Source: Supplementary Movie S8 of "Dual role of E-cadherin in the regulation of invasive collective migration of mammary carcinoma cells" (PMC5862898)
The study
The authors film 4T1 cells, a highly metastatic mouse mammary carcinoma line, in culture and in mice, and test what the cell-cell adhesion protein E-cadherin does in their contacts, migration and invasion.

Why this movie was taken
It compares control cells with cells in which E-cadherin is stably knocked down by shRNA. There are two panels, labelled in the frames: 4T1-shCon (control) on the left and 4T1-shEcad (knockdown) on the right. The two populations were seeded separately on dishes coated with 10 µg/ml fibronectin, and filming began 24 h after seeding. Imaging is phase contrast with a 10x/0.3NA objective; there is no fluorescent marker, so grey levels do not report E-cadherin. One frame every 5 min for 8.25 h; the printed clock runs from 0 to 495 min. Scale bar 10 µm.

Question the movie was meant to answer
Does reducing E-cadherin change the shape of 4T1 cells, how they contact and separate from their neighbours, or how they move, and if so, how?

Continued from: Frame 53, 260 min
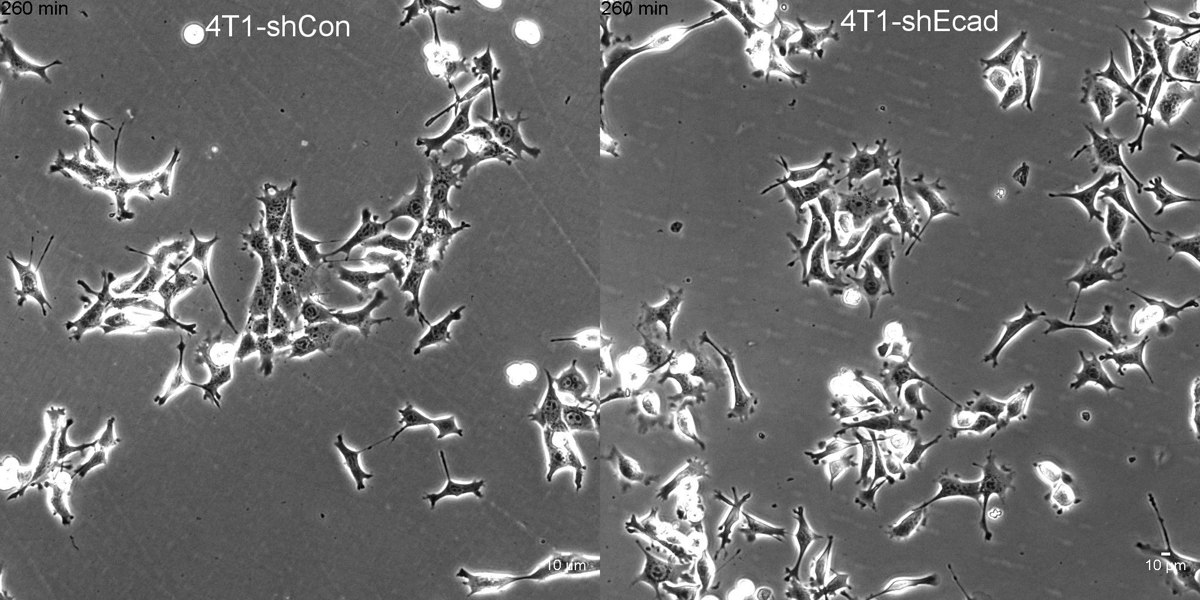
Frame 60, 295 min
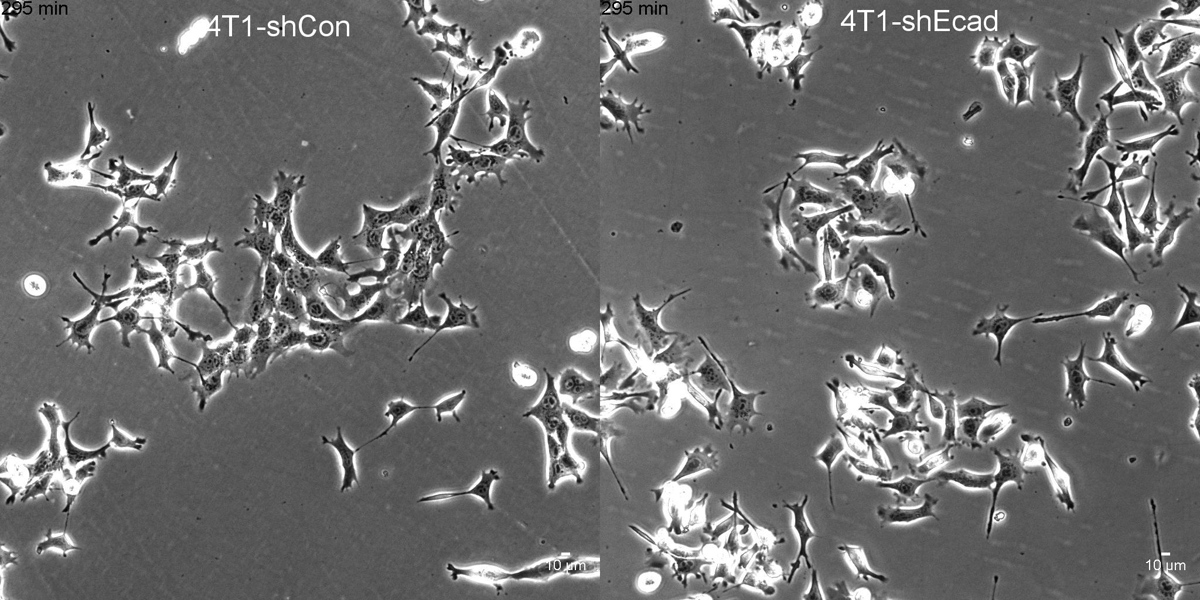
Control cells now consolidate the island and chain into a nearly continuous sheet: cells flatten into the space between them and abut over broad flanks. The chain cell that broke free around 255 min rejoins the base by about 290 min, so that separation was temporary, and rounded cells at the island's lower edge respread against their neighbours by 285 min. Retained E-cadherin probably stabilises these new contacts as protrusions meet, though respreading and crowding also help. Control contacts still yield where narrow: in the isolated trio, the two cells that had stayed together draw out to a thread by about 280 min, so all the remaining links there are slender. The isolated sphere that rounded at 230 min elongates at about 285 min and is a doublet by 295 min, confirming its mitosis.

Knockdown cells regain contacts too. The left-hand spindle that had separated meets a broad, advancing neighbour by about 270 min and stays beside it, and the lower central cluster gathers in nearby cells. Yet the upper cluster opens around larger internal gaps, and the right-hand cells stay largely spindly, meeting mostly by ends or short flanks. Knockdown thus seems to limit how far contacts widen more than whether cells meet.

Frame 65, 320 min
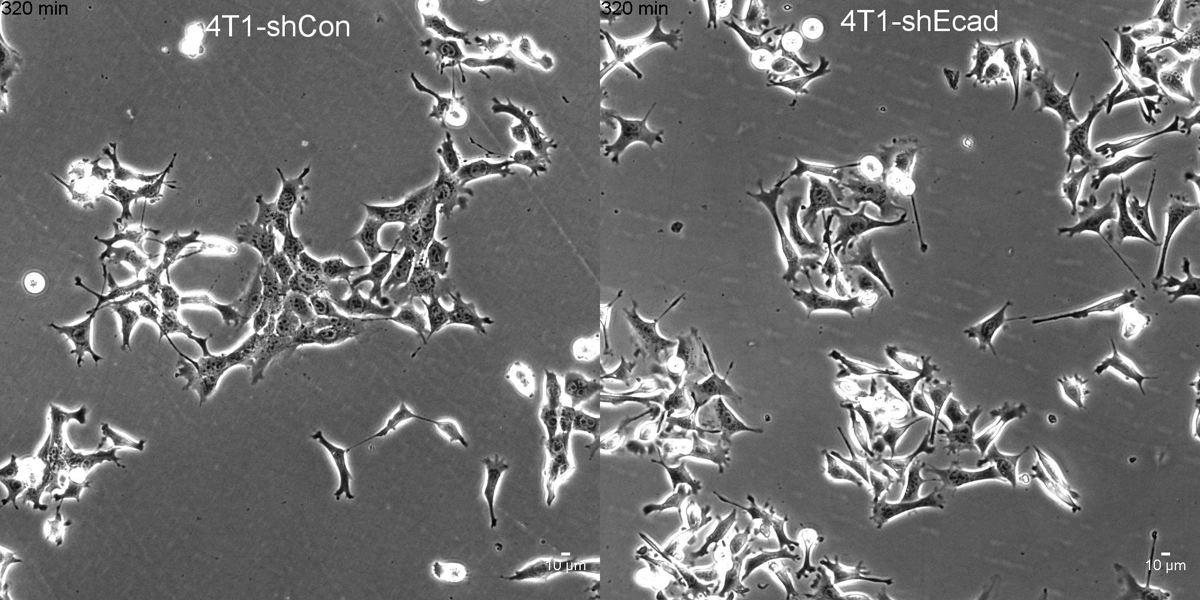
Knockdown cells now trade between clusters rather than dispersing. One cell draws its tail away from the bright lower group after 300 min and by 310 min lies against the base of the left-hand cluster; others then stretch into the space it left, bringing the two clusters nearly end to end. A tailed cell beside the central cluster also shortens and joins its flank by about 305 min. Yet that cluster's lower part opens into splayed spindles, and the upper cluster keeps large gaps inside an arched rim. Residual adhesion probably allows capture, but contacts seldom widen into sheets.

Control cells keep the island and chain joined while the left-hand group extends long cells to the island's side by 315-320 min. Narrow links still fail: the long cell above the chain shortens and rounds by 305 min, opening a gap, and at the lower margin a stretched pair splits between 310 and 315 min, one partner recoiling into a compact body. Recoil that fast suggests stored actomyosin tension. The lone tailed cell beside the trio retracts its tail and turns, showing rapid repolarisation without E-cadherin loss.

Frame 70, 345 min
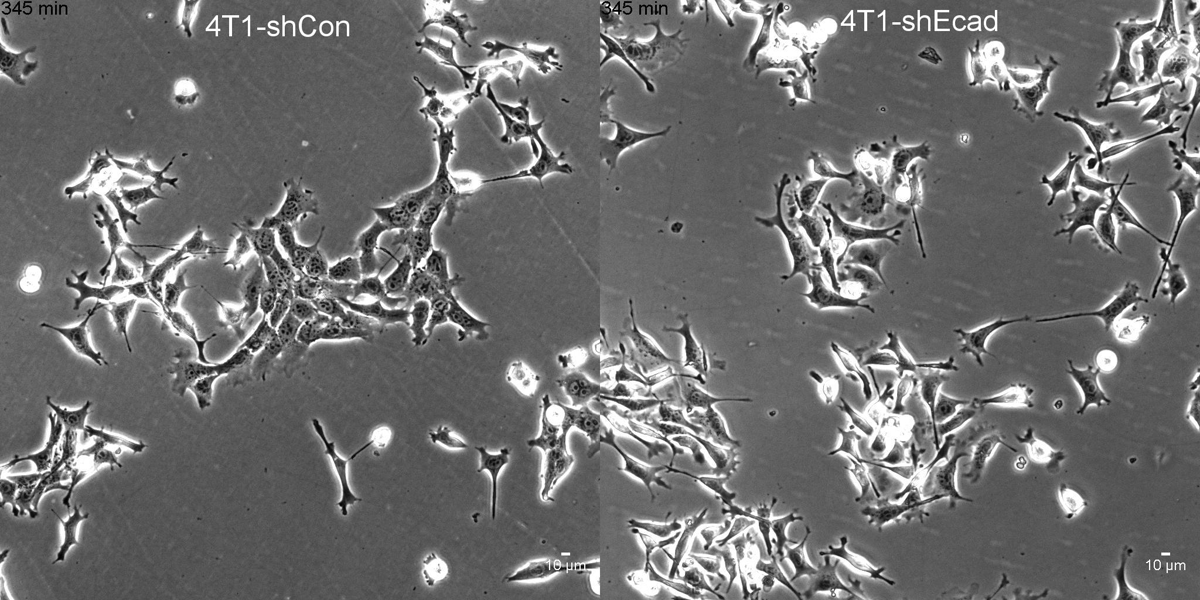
Control cells lose their slender bridges while the island and chain stay packed. The left-hand group's long cells recoil toward the island, one by about 330 min and another by 340-345 min, leaving mainly fine threads across the gap, and the link to the upper-right group narrows from a cell body to a tether. In the trio, the middle cell parts from its right-hand partner between 325 and 330 min and rounds on its remaining thread; the partner moves beside the tailed cell. Contraction probably overcomes small contacts, while broad ones share the load. The left-hand sphere divides by 325 min.

Knockdown cells can part even after lying flank to flank: two spindles beside the central cluster slide lengthwise and separate by 340-345 min, consistent with weak lateral adhesion, though one also rounds up. Yet left-hand spindles pack in parallel, so the knockdown permits side-by-side crowding. An isolated stretched cell becomes a sphere by 330 min and stays round beside its neighbour, probably in mitosis.

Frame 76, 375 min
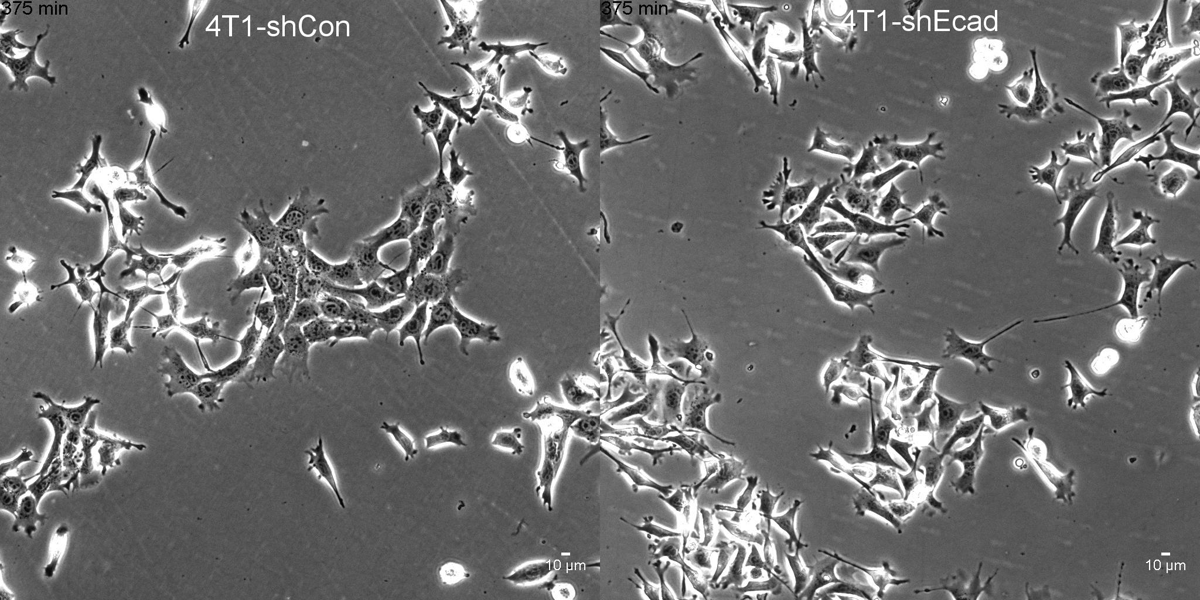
Knockdown cells again re-form a contact that had just failed. The two cells that parted beside the central cluster stretch toward each other by 350 min, meet by 355 min and then slide flank to flank, one still round against its spindle partner. The earlier separation was therefore brief, and residual adhesion or chance collision could explain the recapture. A different pair stays nearly tip to tip on long processes, with a small gap now visible, while one body broadens on the far side. The right-hand cluster opens into separate spindles. The isolated sphere is a doublet by 365 min, confirming mitosis.

Control cells keep the island and chain as a flattened sheet, pierced by a small hole, but shed slender links. The trio's rounded cell loses its thread by 355 min and respreads as a short migratory cell, and the upper-right tether fades away by about 370 min. An isolated sphere becomes spindle-shaped by 355-360 min and approaches the left-hand group, which extends a cell toward it. Broad contacts still appear most durable in the control, while single-cell motility is evident in both populations.

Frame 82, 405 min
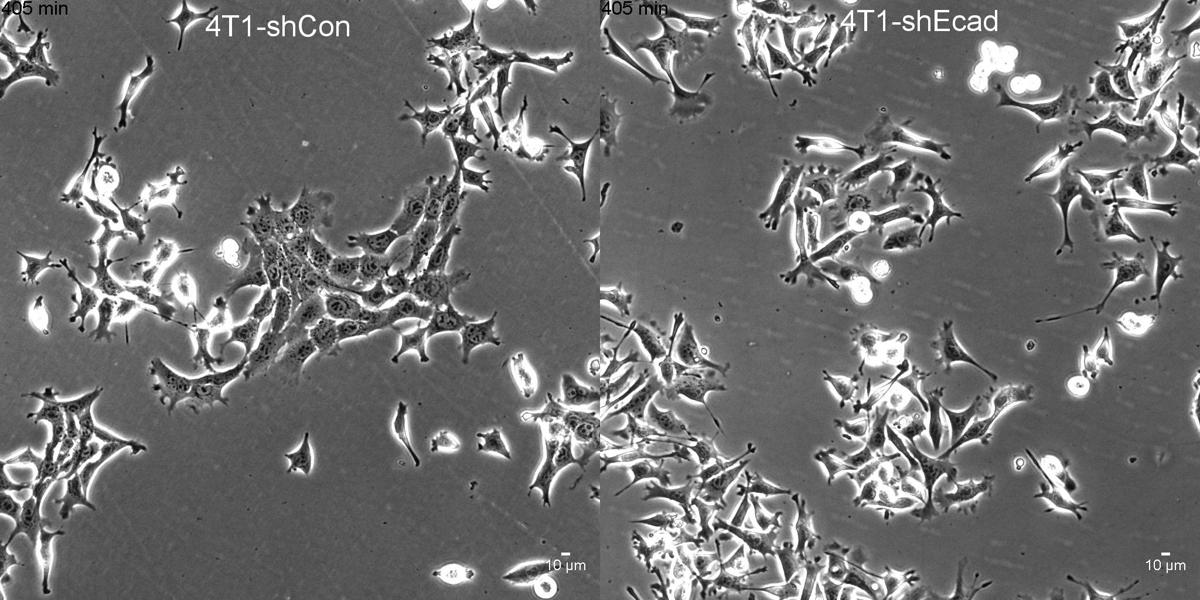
Knockdown cells lose the reaching tip contact, and one partner repolarises. The left cell of the facing pair pulls in its long process between 380 and 385 min, then spreads a broad front away from its former partner, with a new tail behind, by 395-405 min. Its partner keeps its thin process extended, so only one side let go, probably through local contraction or adhesion turnover. The upper cluster widens into a looser ring, but several of its cells round from 385-390 min and one looks like a doublet by 405 min; mitotic loss of spread area may therefore enlarge the gaps. The isolated daughters respread, still close together.

Control cells keep the broad sheet but trade a cell at its edge. A round cell resting on the island's left side until 385 min is gone from there at 390 min, when a similar ball sits on the tip of the left-hand group's extension, about 40 µm away; by 405 min the extension has pulled back and leaves a sphere beside the island again. A rounded cell, offering little contact area, was probably plucked off and returned, although a second cell rounding cannot be excluded. Left-hand cells also meet the island's lower flank, and upper-right cells extend to the chain's tip. The small hole noted earlier is no longer distinct.

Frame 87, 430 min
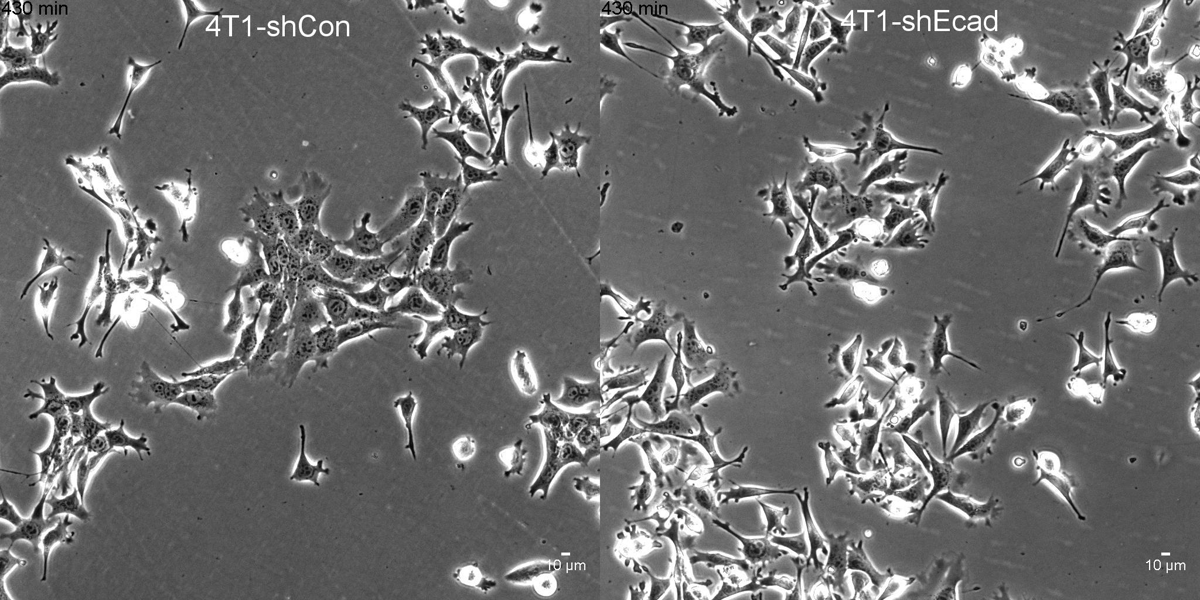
Control cells again lose the bridge between the left-hand group and the island. The bridging cell compacts against the island's base by about 415 min, then spreads along it toward the lower-edge pair. The left-hand cells bunch together and retract, leaving beaded threads across the gap that are very fine by 430 min. Contraction on both sides probably outpulls this narrow junction, drawing membrane into tethers, while broad island contacts hold. Two lone control cells at the lower margin also touch by about 415-420 min, but by 430 min both are separate and rounded: a brief meeting does not guarantee a stable junction.

Knockdown cells partly refill the upper cluster, flattening and drawing closer, so its earlier loosening was reversible. In the central cluster, however, spindles fan out around narrow slits, and a long cell at its right edge detaches by about 425 min and rounds. Residual adhesion may permit regrouping, but lateral contact remains incomplete.

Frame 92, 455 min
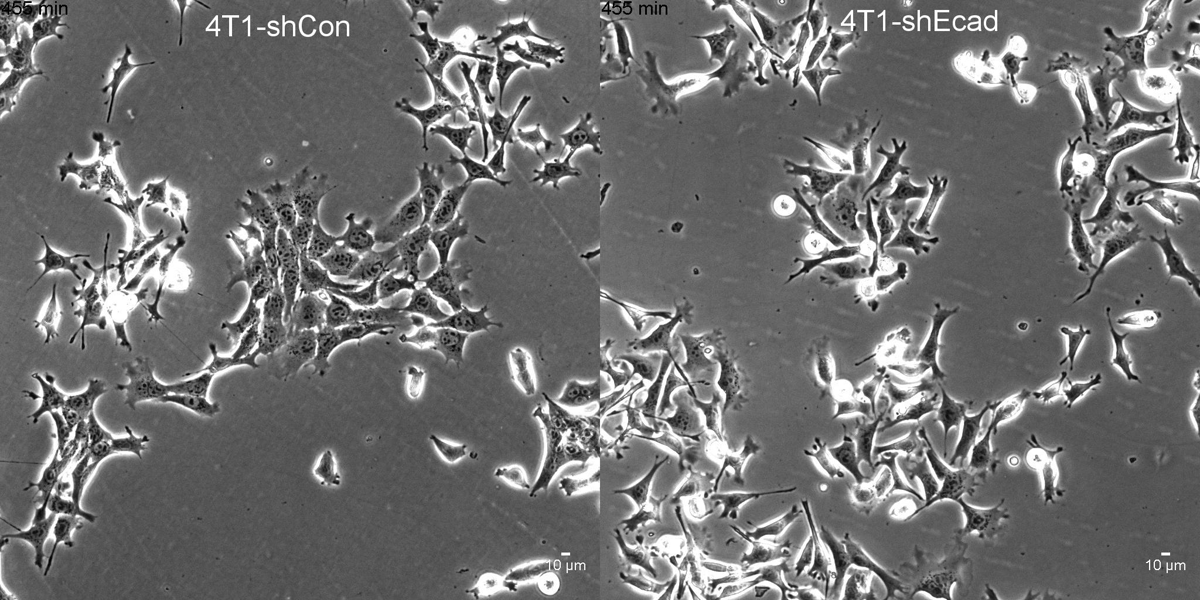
Knockdown cells bridge one gap while opening others. The cell that left the central cluster's right edge stretches out again as a rounded neighbour of the facing pair elongates, and by 450-455 min they form a nearly continuous chain from cluster to pair. That departure was therefore brief, with residual adhesion or chance encounter enough for end-to-end capture. Meanwhile the cluster's left side opens a wide gap, and the refilled upper cluster loosens again into splayed spindles. One flattened cell there rounds by 440 min and stays outside, another rounds by 450 min, so mitotic or contractile rounding may add to the loosening. Yet two left-hand cells bring their flanks together behind broad lamellae, so the knockdown does not preclude lateral contact.

Control cells keep the island packed, and the round cell at its left edge flattens among its neighbours. Nearby single cells lose their long tails by 440-445 min, and one previously rounded cell becomes a short spindle, so individual motility continues beside the stable sheet.

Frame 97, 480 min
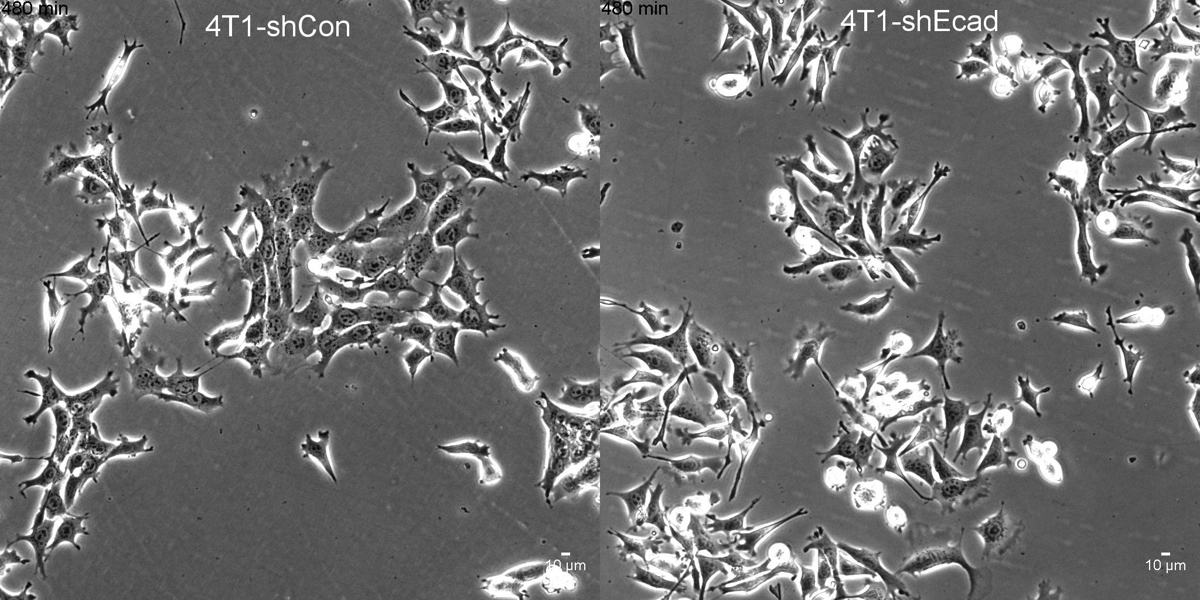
Knockdown cells now shed singles from cluster margins. At the upper cluster's base, a cell stretches outward by 460 min, thins its link by 465 and is a free spindle by 470 min. The broad cell at the central cluster's lower right also comes clear, and the chain to the facing pair breaks, confirming that end-to-end bridge was short-lived. On the opposite flank, a cell advances its lamella away yet keeps a lengthening tail on the cluster, probably because residual adhesion or slow rear release still holds it. Several cells there round up, so lost spread area may contribute.

Control cells also part: the lower-edge pair loses its bridge between 470 and 475 min, leaving at most a thread, and slits open in the island around a cell that rounds inside it. The island nevertheless stays largely continuous. A short cell beneath it spreads against its base by about 475-480 min, and two singles meet nearby. Control cells therefore detach as well, but their broad sheet better survives internal strain.

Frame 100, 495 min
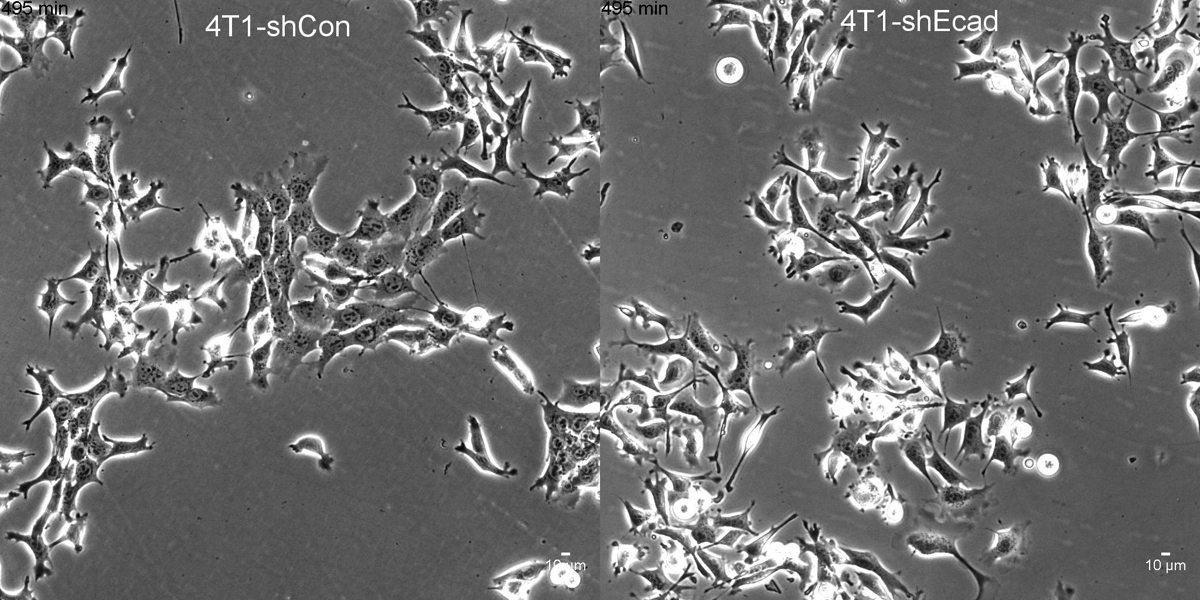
Control cells can lose even a fairly broad junction within one frame. On the chain's outer flank, a cell rounds by 485 min and recoils, leaving long threads to its former neighbours that persist at 495 min. Mitotic entry or contractile retraction probably reduces its contact area. This qualifies my view that broad control contacts are secure, although the rest of the island remains closely apposed. On the opposite edge, a left-hand cell comes up against the island by about 490 min, while another at the lower corner compacts, keeping thin links. The lone cell below pulls in its tail by 485 min and becomes a crescent by 495 min.

Knockdown cells remain grouped but spindly, with open slits in the upper cluster; the free spindle at its base stays close without clearly rejoining. A cell beside the top group rounds by 485 min, probably for mitosis.

Overall, knockdown appears to favour narrow, incomplete contacts over sheets. Both populations separate and rejoin, but control cells that part more often stay strung together by long, lasting threads, whereas knockdown strands were shorter-lived in the cases followed. Local cell movement differs more between packed and loose groups than between the two populations, so a speed difference due to E-cadherin is not shown.

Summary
4T1 cells crawl by gripping fibronectin, protruding in front and contracting behind; E-cadherin junctions, linked to actin through catenins, can resist that pull. At 0 min the control cells included a flattened, closely packed island, while knockdown cells gathered in looser, spindlier groups. Control cohesion was dynamic: by 130-160 min the island had narrowed and opened, then from about 190 to 295 min it merged with the neighbouring chain into a sheet that was broad at 405 min and largely intact at 495 min. Control cells that drew apart often stayed strung together: a thread of about 65-80 µm held island to chain from about 175 to at least 225 min, and one in an isolated trio lasted from about 230 to 350 min. Other slender links failed, some with rapid recoil, and even a fairly broad contact gave way at 485 min, leaving threads. Knockdown cells parted, slid past each other and rejoined within minutes to tens of minutes, as when a pair separated by 345 min and met again by 355 min. They also drew threads (75-95 and 180-215 min), but those followed lasted about 20-40 min. Their clusters persisted but stayed open and spindly, the left-hand one forming a broken ring around 240 min. Cells divided in both populations, and rounding changed contacts as well.

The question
Partly answered. Knockdown cells are more often narrow, with contacts limited to tips or short flanks, whereas control cells can form a flattened sheet; 0, 405 and 495 min show this best. When cells part, long body-to-body tethers are more persistent among the controls, although the knockdown is not tether-free. The difference is not absolute: control cells on the left stay spindly and gappy, the control island loosens at 160 min, and some knockdown cells pack side by side. Reduced E-cadherin therefore probably limits the widening and stability of contacts, tethers included, without causing full dispersal. A speed effect is not shown: local movement is about 0.3 µm/min in the packed control island, but about 0.4-0.5 µm/min both in loose control groups and in most knockdown groups, so packing could explain it. Persistence of single cells would need tracking. The comparison rests on one field per condition, and the knockdown field is somewhat fuller (about 25% against 21% covered at the start, 40% against 34% at the end).

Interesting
1. Knockdown clusters hold together around internal gaps (upper cluster, 160-495 min). Residual E-cadherin, another adhesion molecule or mutual attraction could retain the cells. N-cadherin is a weaker candidate, since another study did not detect it in parental 4T1 cells (PMC11391819), though knockdown might change that. I am confident of the pattern, not the cause. Stain for E-, N- and P-cadherin, deplete calcium, and compare with a full knockout and re-expression.

2. Tethers seem to last longer in control cells (175-225 and 230-350 min) than in knockdown cells (75-95 min). E-cadherin at a tether's end may keep it anchored while the bodies pull apart, so that cells separate without losing their neighbours; one strung cell did return to its group by 130 min. I am moderately sure, because I followed chosen examples and some threads may be retraction fibres or division bridges. Label membrane and E-cadherin, count tethers blind and measure their lifetimes, and use calcium removal, laser cutting or myosin inhibition.

3. Rounding sometimes coincides with contact loss (control, 140-160, 385-390 and 485 min), yet other rounded cells stay attached (knockdown, 210 min). Division may remodel clusters, and E-cadherin might affect whether daughters reintegrate. I am unsure, because some rounding is brief and not mitotic. Use a histone reporter with junction imaging, and block mitotic entry.

